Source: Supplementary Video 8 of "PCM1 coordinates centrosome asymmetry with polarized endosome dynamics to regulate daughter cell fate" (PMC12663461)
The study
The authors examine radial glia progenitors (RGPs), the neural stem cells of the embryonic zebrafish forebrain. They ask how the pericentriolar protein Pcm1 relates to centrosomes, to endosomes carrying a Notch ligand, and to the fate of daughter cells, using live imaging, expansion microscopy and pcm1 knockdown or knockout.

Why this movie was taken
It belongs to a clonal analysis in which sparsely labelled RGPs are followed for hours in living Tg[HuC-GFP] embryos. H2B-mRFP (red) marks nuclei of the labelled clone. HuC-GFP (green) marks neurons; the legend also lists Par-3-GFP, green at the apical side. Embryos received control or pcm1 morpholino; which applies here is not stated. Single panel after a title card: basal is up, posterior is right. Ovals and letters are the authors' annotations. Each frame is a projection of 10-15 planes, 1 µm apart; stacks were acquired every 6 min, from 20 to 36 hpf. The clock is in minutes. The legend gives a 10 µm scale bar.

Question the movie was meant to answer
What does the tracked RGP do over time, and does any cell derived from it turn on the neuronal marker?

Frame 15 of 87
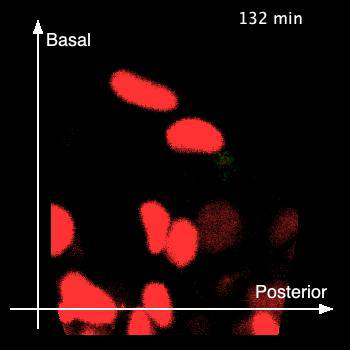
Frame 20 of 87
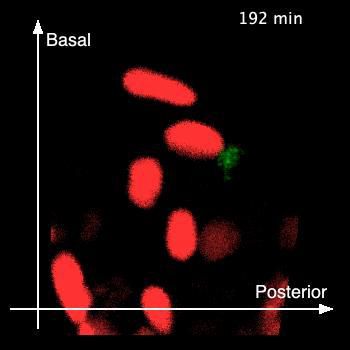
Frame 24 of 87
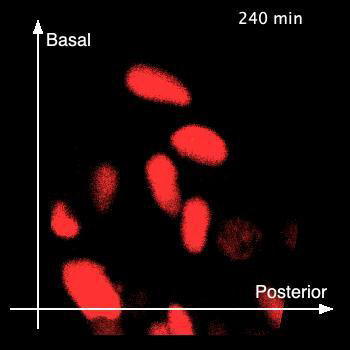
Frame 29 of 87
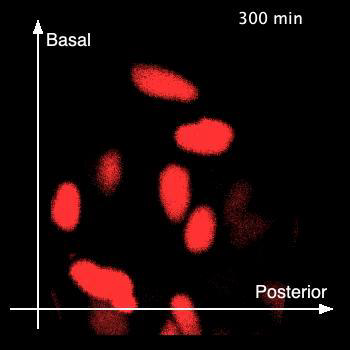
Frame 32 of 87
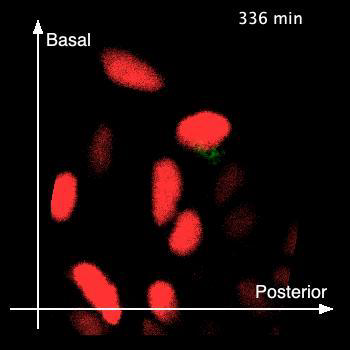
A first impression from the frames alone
In all three clear divisions the anterior daughter becomes the more basal sister. Seen: each progenitor's chromatin separates largely along the anteroposterior axis. Within about 1 h the anterior sister's nucleus lies more basal in the tracked pair (132-192 min), the dim posterior pair (288-324 min) and the apical-anterior pair (396-408 min). The notes describe each pair separately but do not draw out the shared direction. Three of three in one direction would occur by chance one time in four, so this is only a lead. Inference: it could be a tissue-level bias that gives anterior and posterior daughters different early positions, and it could be compared with where Notch-ligand endosomes go. A tilt between the drawn axis and the true local apicobasal axis could also produce it, and the basal nuclei do slope posteriorly toward the apical side early on.

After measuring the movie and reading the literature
No fixed anterior-basal rule for sister nuclei
After a fish brain stem cell divides front-to-back, the front daughter nucleus was further from the ventricle an hour later in three of the four divisions we could score, with one clear opposite case and later swaps, so there is no fixed rule and too few cells to show a bias.

Tests the claim needs but cannot have here: many divisions, 3D distance to the ventricular surface, and labelled Notch ligand. What can be counted is small. One hour after division the anterior nucleus is more basal in 3 of 4 scorable divisions, or 2 of 3 without the tilt-sensitive pair. The absolute rule fails; a partial bias is neither shown nor excluded.

Two of the reader's three cases are solid. The tracked pair is level at anaphase (96 min), and the anterior nucleus is 45 px more basal one hour later and 53 px at 192 min. In the dim posterior pair it is 23-35 px more basal at 288-324 min, but the chromatin already separates at about 45 degrees, so 'largely along the anteroposterior axis' is wrong there. The third case is weak: 8-18 px over about 40 px, with an unrelated neighbour continuing the slope at 13-21 degrees. A 20 degree correction removes nearly all of it.

Against the rule, Video 9 shows a clear anteroposterior division with the posterior daughter 32 px more basal at anaphase and 108 px an hour later; the sisters swap at about 480-504 min. A fourth, uncounted division in Video 8 has the posterior chromatin more basal at 48 min, though its one-hour rank rests on faint objects. The tracked pair itself swaps at about 780 min, so rank is not stable, although that does not contradict the one-hour claim.

Evidence that goes against my reading: most scorable divisions agree, the tracked and dim pairs survive a 40 degree correction, and Video 10, taken at face value an hour on, has its more anterior nucleus on top. I do not count it because the nuclei stack almost vertically, first resolve in the opposite order, and merge in between.

Tilt contributes but is not everything. Basal and apical rows slope in the direction that would make the pattern, yet mid-layer nuclei lie within a few degrees of vertical after 192 min; before that there are only three measurements.

Fig. 3d of the paper prints both orders without comment, and the passages I read do not score sister rank. The nearest opened paper, on zebrafish retina, reports highly variable nuclear movement after an initial basal step. Cause is untested here, and so is any link to Notch-ligand endosomes; in Video 9 the daughter labelled as a neuron is anterior but was the apical one for about five hours.

Conclusion: most likely coincidence in a small, incompletely counted sample, helped by a sloping row.

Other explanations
1. Axis tilt or curved tissue as the whole explanation (about 10%; likely a contributor). For: the line joining the two basal nuclei slopes 28-44 degrees and the apical row 13-21 degrees down to posterior, the direction that would make the pattern. Against: the tracked pair is level at anaphase and still +11 px after a 40 degree correction an hour later; mid-layer nuclei have median long axes 3.5-6 degrees from vertical after 192 min. Before that only 3 measurements exist (median 15 degrees, lean direction not validated), so tilt at the tracked pair's own time is poorly constrained. The needed test, distance to a segmented ventricular surface in 3D, cannot be run on projections.
2. Real tissue bias, general or local to this region (about 10%). For: 3 of 4 scorable divisions. Against: Video 9, and the opposite sign of the fourth division at anaphase.
3. Link to Notch-ligand endosomes or fate: not testable, DeltaD is not labelled. In Video 9 the daughter labelled N is anterior but was apical for about 5 h; in Video 8 both daughters are labelled P despite a large early rank difference.
4. Identity swap in projection: unlikely in the first hour for the tracked and Video 9 pairs, whose nuclei are traced through consecutive frames; possible for the dim pair, which overlaps at 276-312 min, for later swaps where nuclei touch, and for Video 10.

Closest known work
Nearest opened: PMC7538155 (passages): zebrafish retina, most daughter nuclei move basally within minutes of birth, then displacement is highly variable; two sister tracks are plotted over a cell cycle. Same: variable position after division. Differs: retina, no AP comparison in the passages read.
PMC12663461 (source; passages and Fig. 3): same cells and AP division axis; shows both rank orders without analysing them.
PMC2791877 (passages; stochastic movement taken from the abstract): zebrafish retina, no AP sister comparison seen.
PMC5356445 and PMC11659106: search abstracts only, not opened.
Six searches found no report of an anterior-basal bias. What is left as new: nothing established; only an unpowered question about a partial bias.

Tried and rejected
Segmented and located the three pairs; used a peak finder for the dim pair because masks merged. Tested tilt by rotating offsets 10-40 degrees, and by the slopes of basal nuclei and the apical row: tilt removes the third pair only. Mid-layer long axes do not show a large tilt after 192 min, which counts against tilt. Searched Video 8 for uncounted divisions and found one of opposite sign at anaphase. Checked Videos 9 and 10. Rejected Videos 1 and 4 as tests (too short) and Video 10 as a vote (near-vertical stack, merging). Could not run: 3D distance to the ventricular surface, a large sample, control against pcm1-deficient, DeltaD label. Rigid translation cancels in sister differences; rotation does not.

